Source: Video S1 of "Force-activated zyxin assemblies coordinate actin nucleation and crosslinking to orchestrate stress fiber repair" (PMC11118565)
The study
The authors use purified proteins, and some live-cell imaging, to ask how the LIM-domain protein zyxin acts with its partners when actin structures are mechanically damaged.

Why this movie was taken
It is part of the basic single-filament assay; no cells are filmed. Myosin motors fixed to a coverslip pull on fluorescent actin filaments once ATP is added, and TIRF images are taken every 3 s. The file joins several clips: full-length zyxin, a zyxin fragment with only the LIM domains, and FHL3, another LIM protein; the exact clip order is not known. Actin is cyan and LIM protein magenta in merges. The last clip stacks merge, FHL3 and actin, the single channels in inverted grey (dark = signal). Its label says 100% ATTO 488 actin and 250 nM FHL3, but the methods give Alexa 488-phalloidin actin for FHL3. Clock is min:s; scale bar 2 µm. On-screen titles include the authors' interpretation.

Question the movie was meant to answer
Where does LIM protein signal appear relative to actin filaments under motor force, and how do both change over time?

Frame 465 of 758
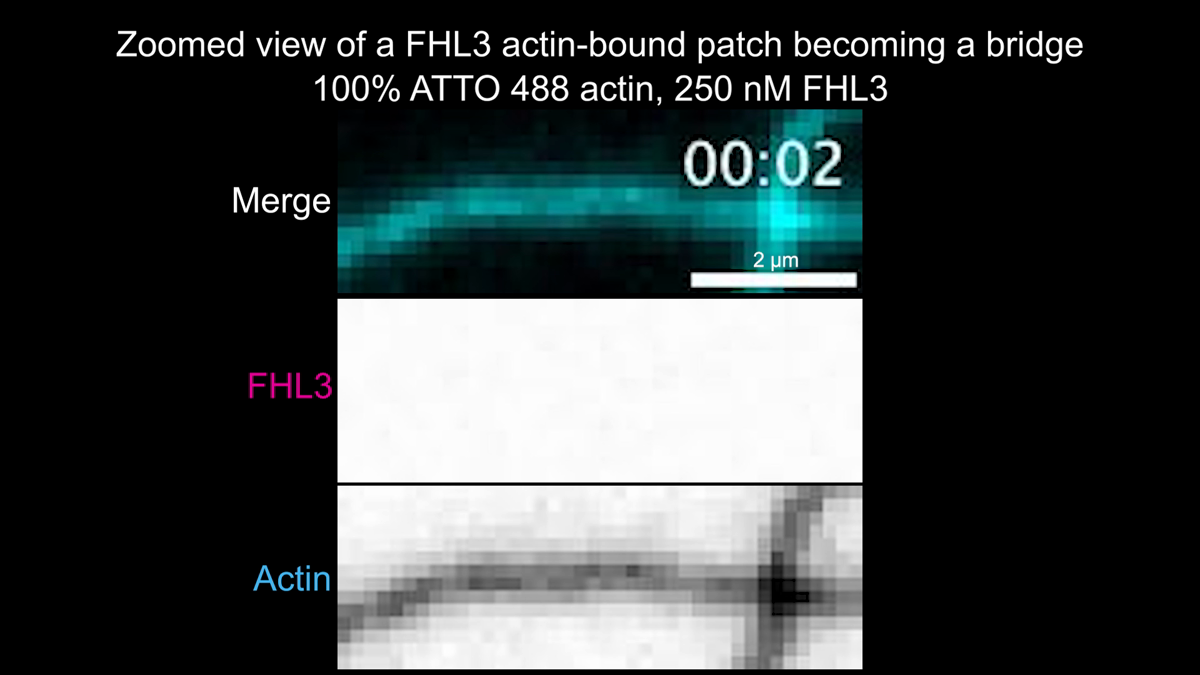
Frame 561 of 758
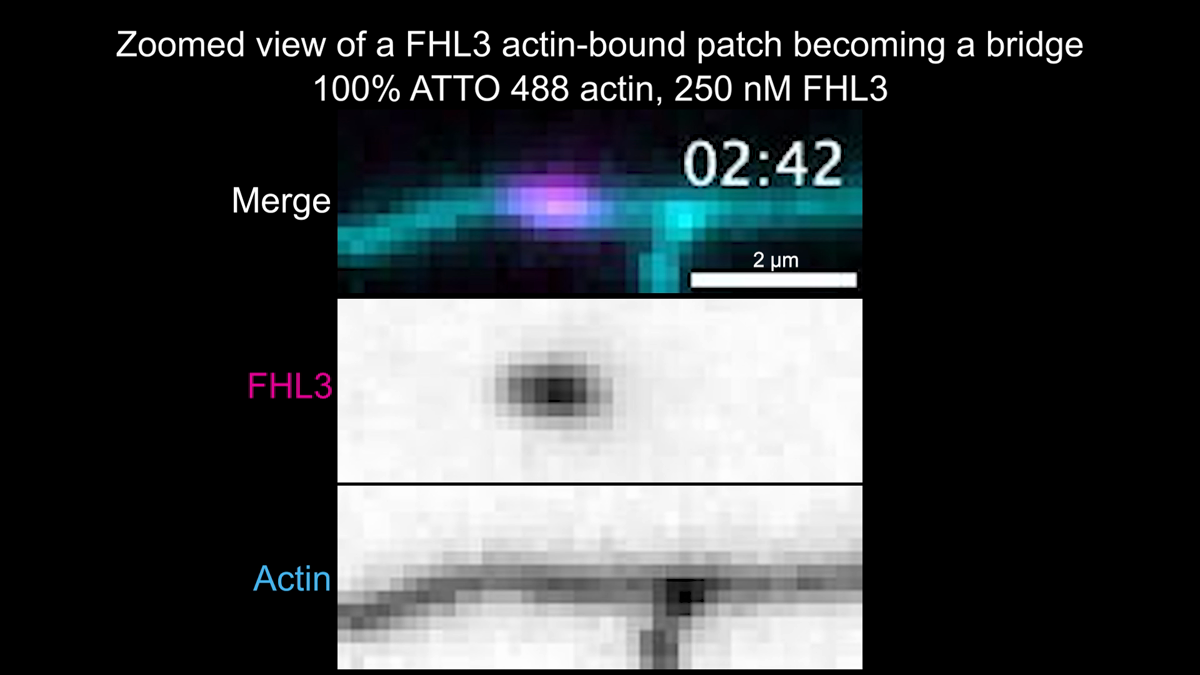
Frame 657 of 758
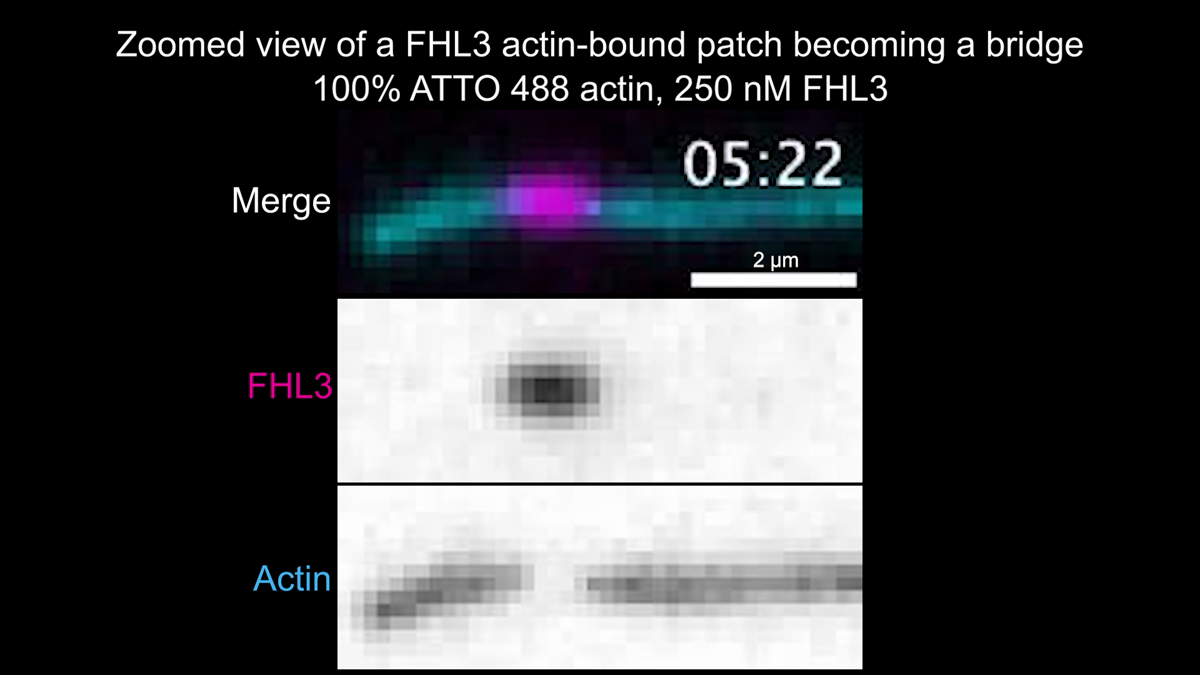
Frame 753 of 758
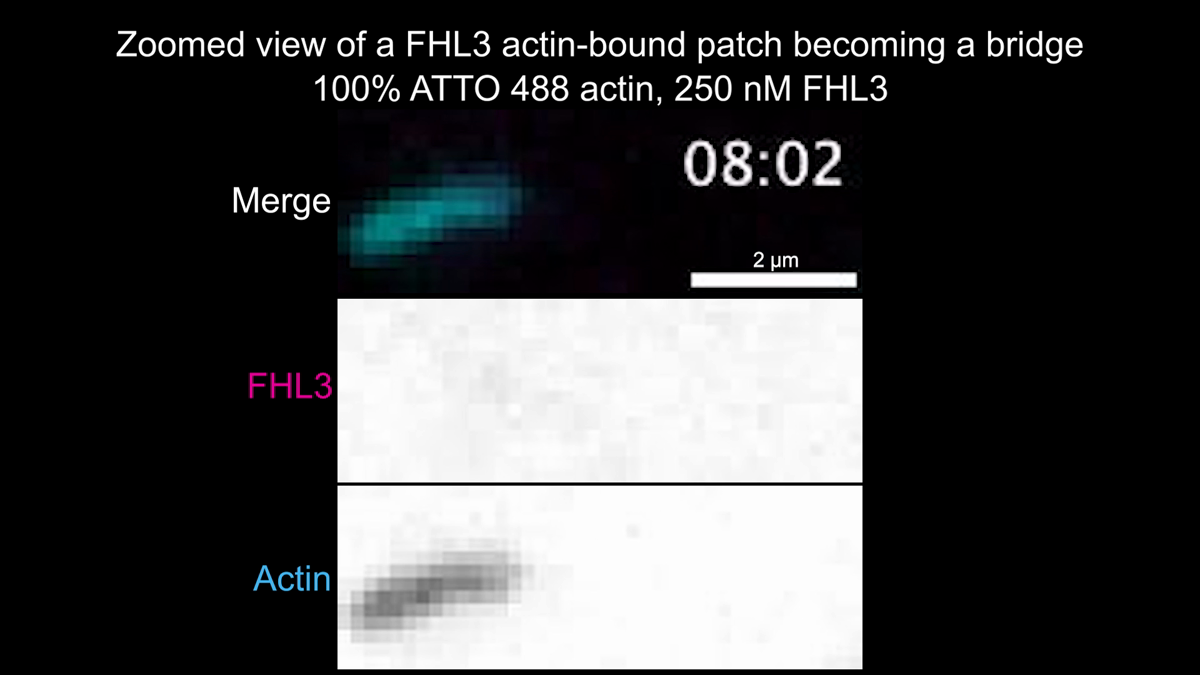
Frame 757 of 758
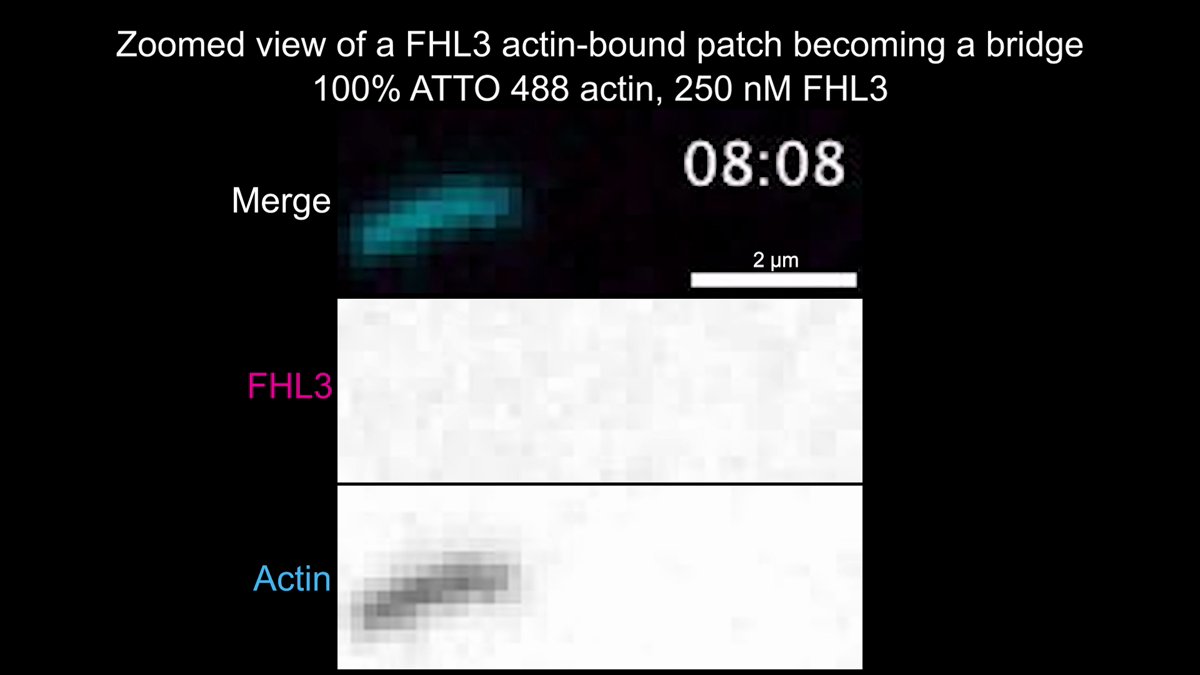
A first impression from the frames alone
A fragment held still for over two minutes leaves within seconds of FHL3 loss. Frames: with FHL3 across the gap, separation stays near 0.8 µm to 06:54. FHL3 is gone at 06:58 with the gap still about 0.8 µm, which reaches 1.1 µm at 07:02 and 1.5 µm at 07:08. The zyxin gap likewise widens more than ten times faster once its bridge is lost. Inference: the patch carried or blocked motor-driven displacement. The order, patch loss first and movement next, is what a failing tether predicts. Hidden actin snapping at the same moment remains possible.

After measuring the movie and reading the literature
Broken actin piece leaves once FHL3 patch detaches
In one filmed event, a broken actin piece that had sat still for about two and a half minutes beside an FHL3 patch moved away within seconds of the patch vanishing, which the source paper already reports and plots as a bridge stall followed by bridge rupture.

No one removed the patch deliberately and no force was measured, so what follows shows order in time; cause is inferred.

Surface-bound myosins pull actin filaments until they break, and LIM-domain proteins gather at the damage. In the one FHL3 clip a patch forms on an intact filament, the actin beneath breaks at 04:18-04:24, and FHL3 then spans the gap.

The observation is right. With FHL3 present the gap holds at 0.65 µm and the right end drifts about 0.3 nm/s. FHL3 is bright at 06:54 and gone at 06:58, when the gap is still 0.67 µm; it is 0.92 µm at 07:02, 1.30 µm at 07:08 and 2.85 µm at 07:38. A texture test that responds to simulated one-pixel slides shows no sliding before loss.

Separation is faster after patch loss in 3 of 3 bridge clips in this file: FHL3 (about 100-fold), zyxin (about 11-fold) and zyxin-LDO (about 7 to 35 nm/s). But loss clearly before movement is resolved only in FHL3, 1 of 3. The other movies give 0 of 2 clean repeats. In S2 zyxin leaves a gap whose edges then stay in place for about 15 s, though it may not have been a load-bearing bridge; S6 is confounded.

Restraint by the patch is the best reading, about 0.7. Against it: the filament was already stationary before it broke; the left piece stays still without FHL3, so its stillness needs another cause and the anchor may be the glass; and the gap has an actin excess of about 6-8% of a filament over the freed edge, which blur and haze could explain but which leaves a dim strand possible.

A moving filament touches the patch just before loss, but an earlier crossing at 01:28-01:42 did nothing. That is only a lead.

The source paper already makes the claim: bridge stall, dissociation in a single frame, then faster free gliding, plotted for zyxin (Fig. 1G), LDO and FHL3 (Fig. S1I, S1K). S1K's labelled 258 and 463 s match this clip, so it is very likely the same event; its 398 s rupture line precedes the movie's 414 s, perhaps through the 10-frame smoothing. In cells, failed strain sites retract rapidly (PMC3749209). The finding is real, reasonable, single-event and not new.

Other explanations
(1) Patch stuck to glass, as the authors speculate for tails: the patch never moves and the left piece is independently stuck. About 0.25; compatible with restraint, not with a true fragment-to-fragment tether. (2) Hidden actin strand that snapped. Gap-side actin is 11.8 and 10.6 (39 and 33 px from the bridged edge) against 5.5±2.9 and 5.9±2.6 at the freed edge; at 26 px they are equal (13.6 against 13.3). So there is an excess of about 5-6 units, 6-8% of the filament (83). This goes against my first reading that the profiles match, which held only for frame 717. Blur from the left piece 0.6 µm away and haze could make it, but a dim strand is not excluded. About 0.15. (3) Release first, FHL3 falling off as tension drops: sub-frame order unknown in FHL3 and unresolved in zyxin and LDO. About 0.15. (4) A filament touching the patch at 06:52-06:54 knocked it off: 1 coincidence for; 1 crossing of the same patch against (01:28-01:42, actin still intact, no loss). About 0.1, as a trigger only. (5) Drift, focus or bleaching: excluded by the fixed, sharp left piece and the single-step loss.

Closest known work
PMC11118565 (opened, source): same proteins, assay, conclusion and very likely the same event (Fig. S1K). Left as new: only that a filament touches the patch just before loss, that the left piece stays still, and the S2 counter-case. PMC3749209 (passages opened): in cells, LIM domains of zyxin and paxillin are recruited to stress-fibre strain sites, and failed sites show rapid, permanent retraction of both ends; differs in being whole stress fibres, with no single-filament bridge. PMC3711034 (abstract only): LIM-dependent recruitment to damaged fibres. PMC11867737 (published version): not in the open collection.

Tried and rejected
First scale-bar detection picked text, corrected in a check. Frames 627, 653, 689, 713 gave false gaps and were dropped. The right-end slope over 631-711 (1.2 nm/s) jumps between camera pixels in its first half; 663-711 is quoted. No duplicated frames at the loss. My first statement that the bridged and freed edges have the same profile was too strong. Sliding control was run by simulated shifts; a fixed camera or compression pattern could also raise the static correlation.

